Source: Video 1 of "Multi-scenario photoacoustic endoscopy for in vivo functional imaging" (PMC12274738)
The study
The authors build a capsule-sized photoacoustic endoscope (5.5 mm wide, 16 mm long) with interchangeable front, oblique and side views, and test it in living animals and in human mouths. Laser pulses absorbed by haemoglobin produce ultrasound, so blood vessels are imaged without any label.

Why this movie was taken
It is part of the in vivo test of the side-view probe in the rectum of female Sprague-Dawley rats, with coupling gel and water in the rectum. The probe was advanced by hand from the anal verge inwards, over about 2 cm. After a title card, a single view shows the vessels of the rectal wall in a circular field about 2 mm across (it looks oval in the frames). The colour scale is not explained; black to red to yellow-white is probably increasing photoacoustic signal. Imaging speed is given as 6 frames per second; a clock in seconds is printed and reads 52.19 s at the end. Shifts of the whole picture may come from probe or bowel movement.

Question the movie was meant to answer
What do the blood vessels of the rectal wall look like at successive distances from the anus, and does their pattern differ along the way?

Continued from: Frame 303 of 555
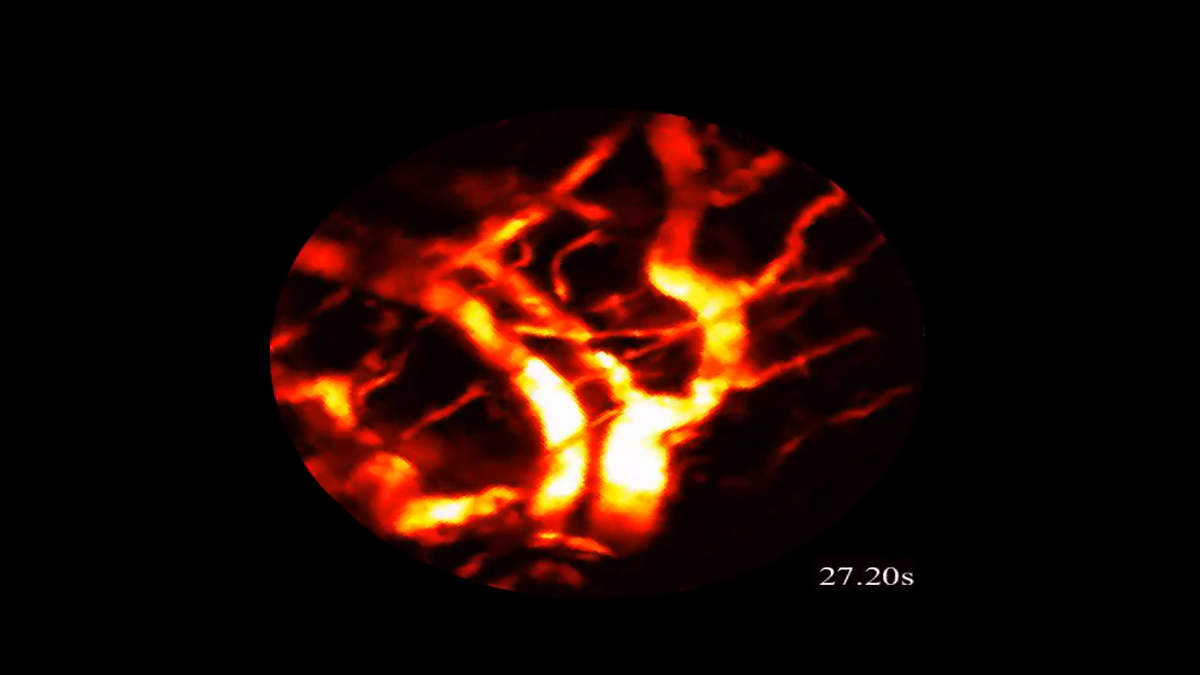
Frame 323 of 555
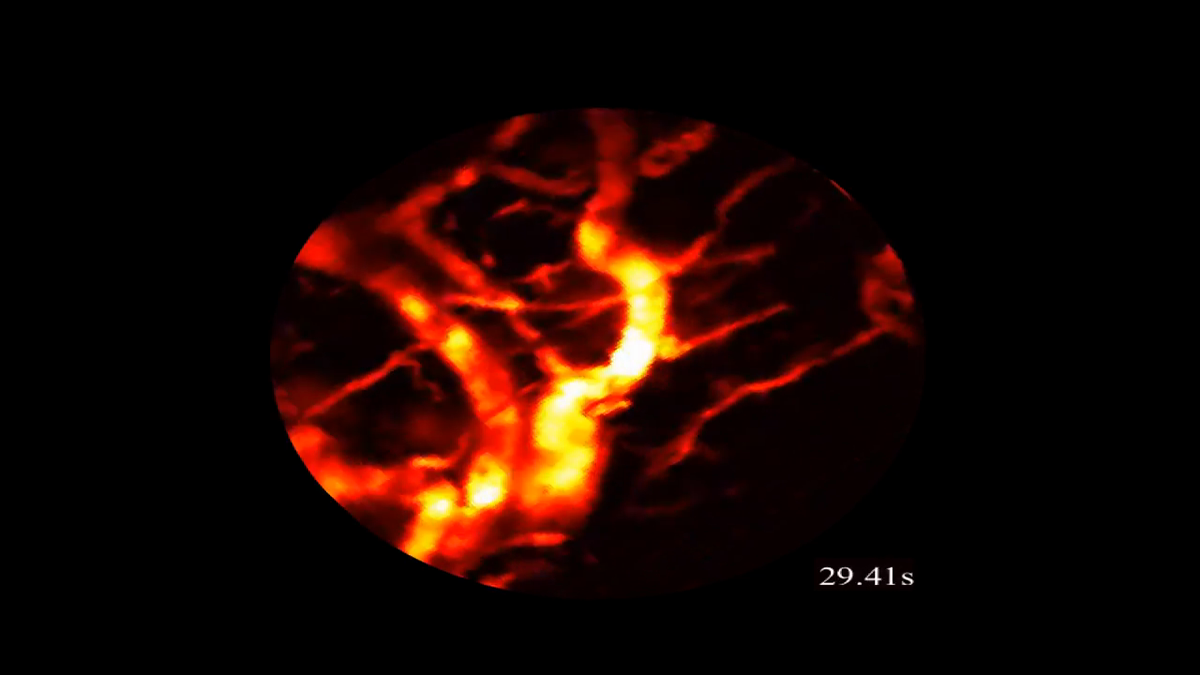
The fragments I noted inward of the winding vessel belong to one long, thin vessel, so this wall is thinly served rather than avascular. By 29.41 s it runs almost unbroken from a tangle at the inward limit of the view to fine twigs near the stout segment, with no clear junction there. It probably supplies or drains mucosa between two larger routes.

The vessel crossing the trunk lines up at 28.05–28.73 s with the winding arch-side vessel I described as reaching the trunk's end. Some of that blood may therefore pass over the trunk rather than join it.

The wall slides anally, returns inward by about 0.16 mm between 27.54 and 28.39 s, then slides anally again, about 0.25 mm net, with a sideways shift at the end. This return begins about 1.9 s after the previous one, slower than the roughly 0.9 s breath cycle reported for a rat under isoflurane (PMC11979124). Ordinary breathing is therefore not the best fit, and hand or bowel motion is at least as likely. The trunk saturates, then dims as the winding vessel's lower limb brightens at centre, so constriction there is now unlikely.

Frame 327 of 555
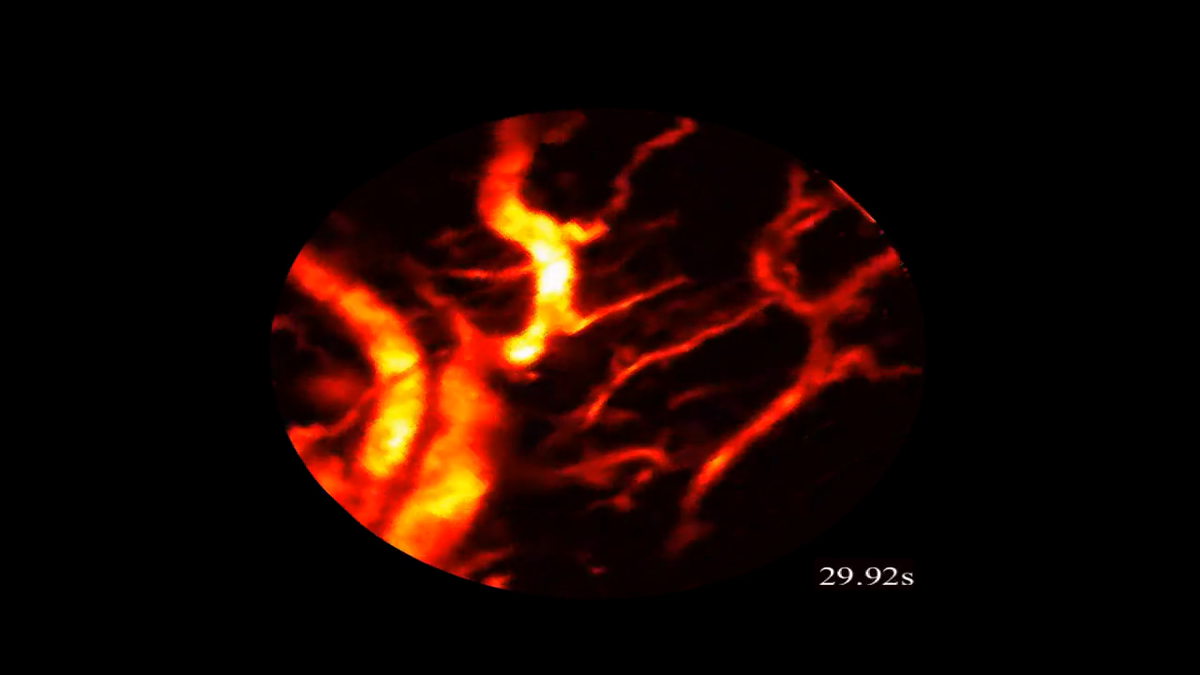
The thin vessel that served this sparse wall now has a visible partner farther inward: its far end reaches the side of a curved loop, and the loop joins a forked vessel. One limb runs toward the inward edge, while a longer limb heads back anally and frays into faint twigs. The tangle noted earlier is therefore a branching vessel, probably an arteriole or venule serving mucosal patches. Several short, curved vessels also appear between it and the stout segment, so I overstated how thinly this wall is served. The tissue slid anally by about 0.3 mm, fastest before 29.58 s, bringing these features into view.

The winding vessel and narrower companion both converge on the broader stout segment, which would suit tributaries entering a collecting vein. By 29.92 s the winding vessel's connection dims and the stout segment blurs as the trunk brightens, so focus or depth is likelier than narrowing. The trunk, still separated by a narrow gap, could be the vein's companion artery, but calibre and course cannot prove it.

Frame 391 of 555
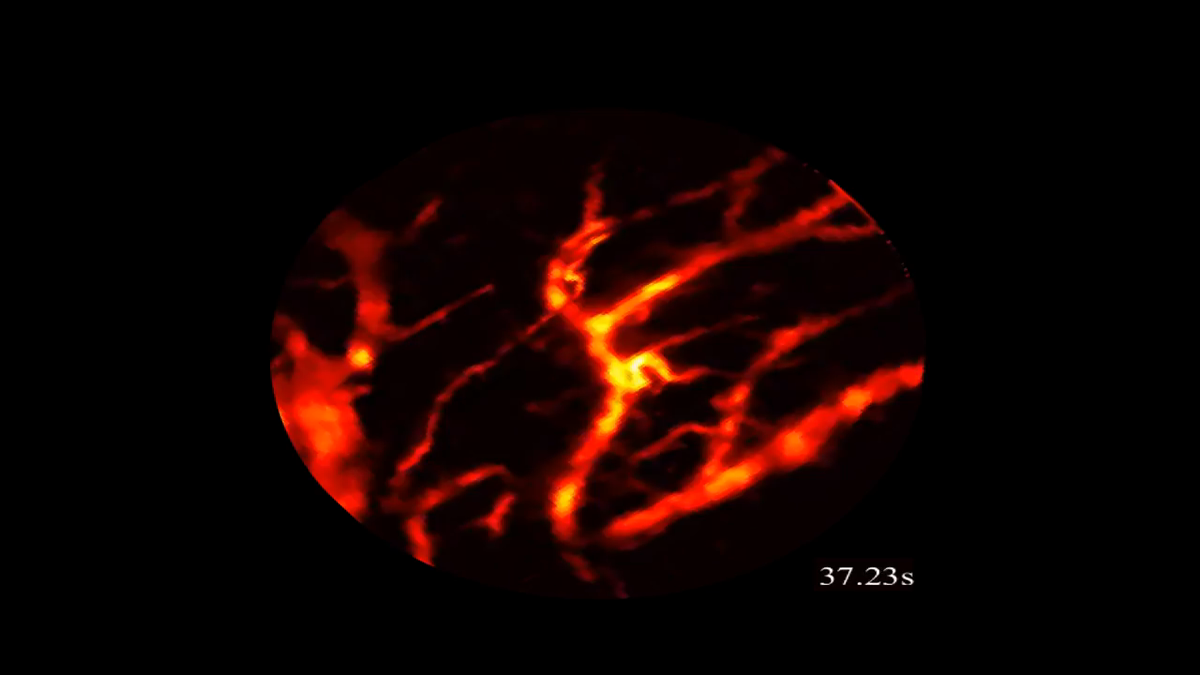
The rectal wall keeps its vascular layout for about 7 s, then rapid sliding brings a new supply region into view. The tissue is not still: it slides another 0.1 mm anally by 30.26 s, comes back inward by roughly 0.25 mm by 33.15 s, then wanders back and forth within about 0.1 mm until 36.89 s. Across this motion the large vessels show no sustained narrowing, so these views give no sign of a lasting local constriction. The crossing vessel keeps its narrow dark line over the trunk, strengthening a shallower course. The stout segment blurs beside the sharp trunk, probably because it lies deeper. From 30.43 s, and clearly between 32.30 and 34.68 s, a forked thin vessel reaches the stout segment's edge, a likely tributary, though overlap is possible.

Between 36.89 and 37.23 s the wall slides anally by about 0.7 mm. The forked vessel brightens near the centre and its inward limb divides again, so it is a more substantial branch than the arteriole or venule I suggested. A thick oblique vessel appears beside it, giving off finer branches toward the fork's territory. The two may be neighbouring supply and drainage routes; their tips come close, but no junction is clear.

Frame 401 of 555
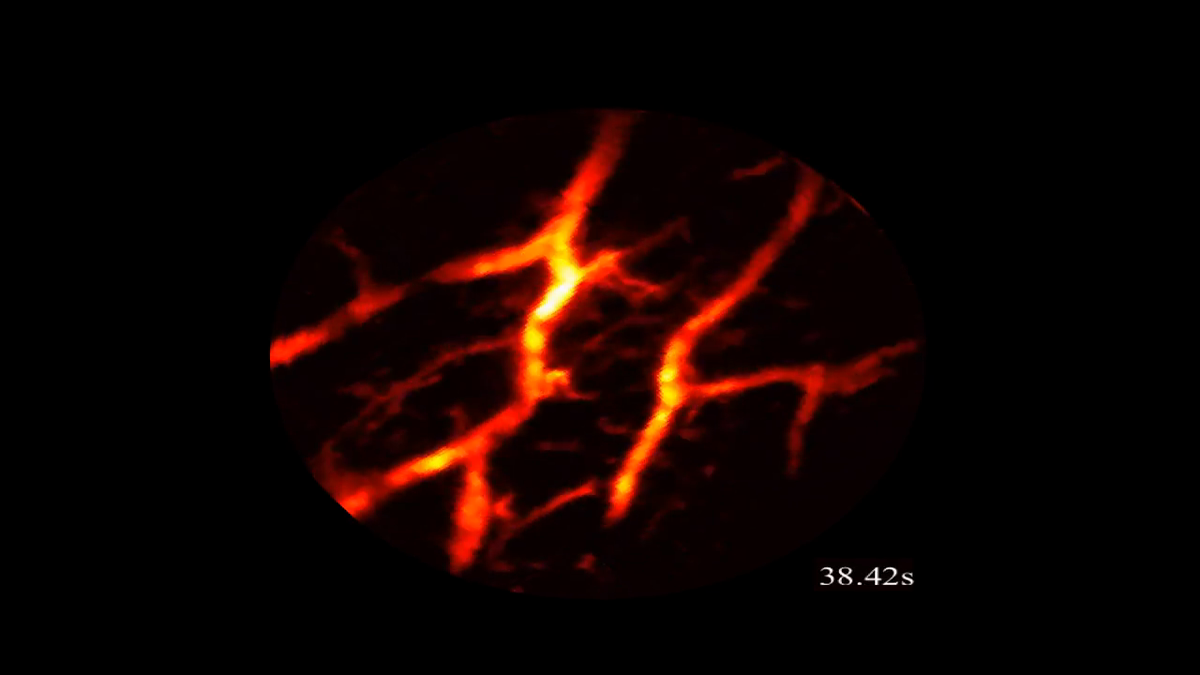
Farther in, the rectal wall is served by branching trees whose large limbs join a common stem, and the two routes I called neighbours now appear connected. The wall jumps anally by about 0.5 mm between 37.23 and 37.40 s, is nearly still until 37.57 s, then slides nearly 0.2 mm more by 37.74 s. Throughout 37.40–37.74 s a curved vessel runs from the fork's arched limb to the side of the thick oblique vessel. A narrower vessel crosses that link, so some of these contacts may be overlaps rather than open junctions.

After 37.74 s the wall slides anally by about 0.6 mm within 0.34 s. By 38.08 s the oblique vessel and a second curved one, with a fine mesh of twigs between them, meet in a thick stem. This shape suits mucosal blood gathering into submucosal veins, but a dividing artery would look the same.

By 38.42 s another large vessel with a forked side branch lies inward. A thin vessel extends from near a downward branch of the curved limb almost to it, perhaps a cross-link. Exposure of new wall, about 1.6 mm overall, explains the rapid change, not vessel growth or dilation.

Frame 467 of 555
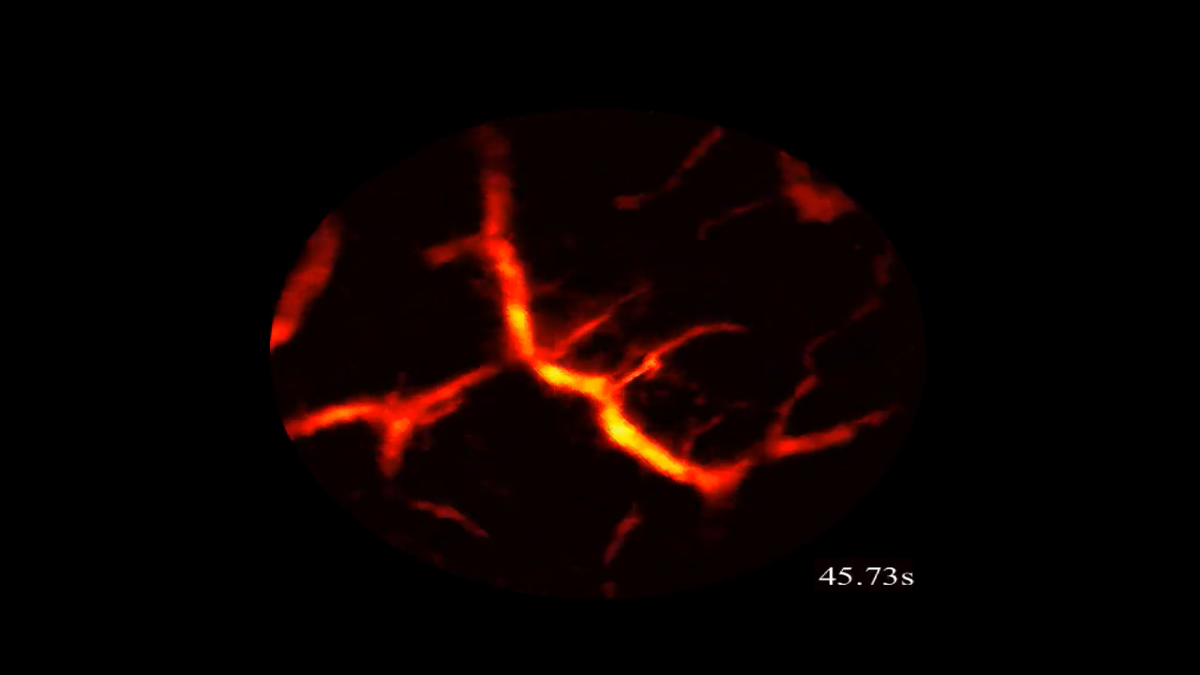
The deeper rectal wall is served by a wide-meshed network: large vessels running mostly across the gut axis, joined by narrower axial bridges, unlike the axial trunks near the anus. That suits a submucosal plexus feeding or draining the mucosa all round the tube, though probe rotation could also alter the apparent direction. The wall slides anally by about 1.3 mm net, mainly in steps before 40.80 and 43.35 s and again after 45.39 s, with inward returns of about 0.1 mm between.

The forked side branch I noted is part of such a bridge: by 39.95 s it reaches a third large vessel, which continues inward as a stout, winding limb. Fine branches leave that limb's inward side, and by 45.73 s its far end meets another forked branch, so it probably gathers or distributes mucosal blood.

The fine mesh between the large vessels, visible through 42.50 s, is mostly lost from the same wall by 43.01 s as the wall slides 0.3 mm, and it does not return. Loss of focus or signal is likelier than capillary emptying over half a second, but brief compression cannot be excluded.

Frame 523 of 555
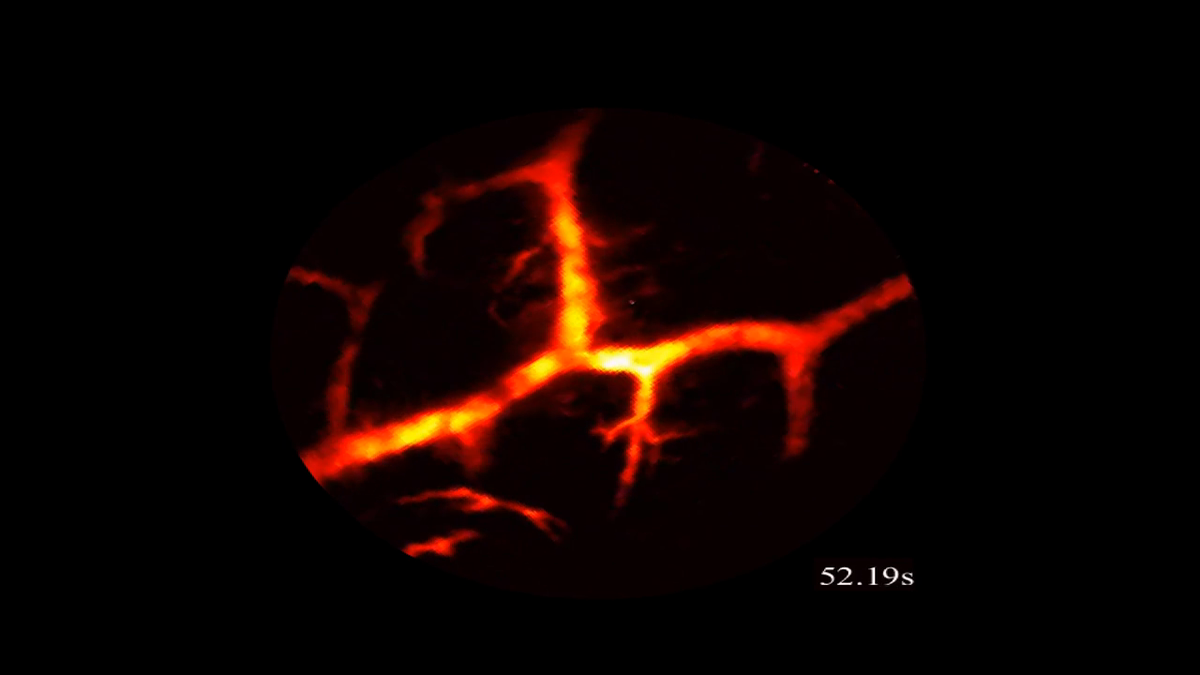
The deeper wall looks like a polygonal mesh of large vessels, with finer trees filling its spaces, giving blood several ways round a compressed segment. The forked branch at the stout limb's far end is itself a major route, running into a three-way junction by 46.75 s and onward by 47.94 s. Thick segments now run along the axis as well as across it, so I overstated the crosswise bias.

The wall slides anally by roughly 2.5 mm net, but returns inward by 0.15–0.2 mm at 47.09–47.43 and 49.13–49.64 s. Around the second return, from 48.96 to 49.98 s, layout and calibres hold steady. A thin vessel rising from the next large segment divides within the mesh; from 50.15 to 51.51 s one limb reaches a larger vessel, suggesting a mucosal arcade. At 52.19 s that end is still attached to the larger vessel, and only the middle of the limb has dropped out, probably from lost focus or signal. A tuft of twigs sharpens near the centre, probably through focus rather than filling.

Compared with the parallel anal trunks, this pattern suits a submucosal plexus; artery and vein remain indistinguishable. Fine curves at one edge barely move with the wall, so they may not be wall vessels.

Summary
The rectal wall is supplied and drained by layered vessels, and haemoglobin in their red cells reveals where blood lies. As the probe moved inward, the wall slid past in steps with small returns, so most apparent change was new tissue rather than remodelling. Near the anus (3.23 s), thick trunks ran side by side along the gut axis, ending in curling branches at a crosswise vessel (7.31 s). Farther in, large vessels converged at a hub where some contacts may be overlaps (16.83–22.78 s). Side loops and thin branches then linked an axial trunk to neighbouring large vessels (23.46–26.86 s). A more thinly served stretch followed (29.92 s), then branching trees meeting in thick stems (38.08 s), and finally a wide polygonal mesh with fine twigs in its spaces (46–52.19 s). This layout suits submucosal vessels serving the mucosa, with cross-links that could keep blood moving under compression. When the tissue moved little, calibres held broadly steady; brightness changes mostly followed position, so focus explains them better than vessel filling or constriction.

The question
The movie answers partly. Vessel pattern does differ along this path: parallel axial trunks near the anus (frame 91), a cross-linked network (frame 145, about 1 mm farther in), convergent trunks with side loops (frames 251–299, about 2–4 mm), sparser thin vessels (frame 327, about 4.7 mm), and a wide polygonal mesh deepest in (frame 523, about 11 mm). These distances sum the wall's shifts since 3.23 s, taking the field as 2 mm wide; they are approximate, least certain across the fast jumps near 37.3 s, and total only about half of the stated 2 cm advance. The contrast between the two ends is clear; the steps between are gradual and my divisions are approximate. An independent rotational photoacoustic study of the rat rectum likewise reported many parallel longitudinal vessels near the anus, a grid-like network about 2 cm in and branching trunks about 3 cm in (PMC9734171), so the anal end agrees well. The distance of the first view from the anal verge is unknown, and each field covers only about 2 mm of one side of the wall in one animal. Probe rotation, focus and pressure could alter apparent direction or density, and arteries, veins and most capillaries are not distinguished.

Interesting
1. The crosswise vessel where the anal trunks end (7.31 s) might mark the anorectal junction, where caudal and cranial supplies meet. Confidence is low, because no epithelium is seen. Marking the site for histology, and tracing dye injected separately into each supply, would test this.

2. The trunk and stout segment run together across a lasting narrow gap (26.86–35.87 s), with a thin vessel crossing the trunk. They could be an artery and vein, the stout one collecting tributaries. Pairing is moderately likely; identity is uncertain. Multi-wavelength oxygen measurement, flow imaging and smooth-muscle staining would decide.

3. Arcades and meshes recur (23.46 s, 50.15–51.51 s), perhaps preserving mucosal flow when stool or gas compresses one route. The loop shapes are fairly convincing, but open junctions and this function are not shown. Depth-resolved imaging could separate junctions from overlaps, and graded balloon distension or occlusion of one link, with flow measured, would test rerouting.

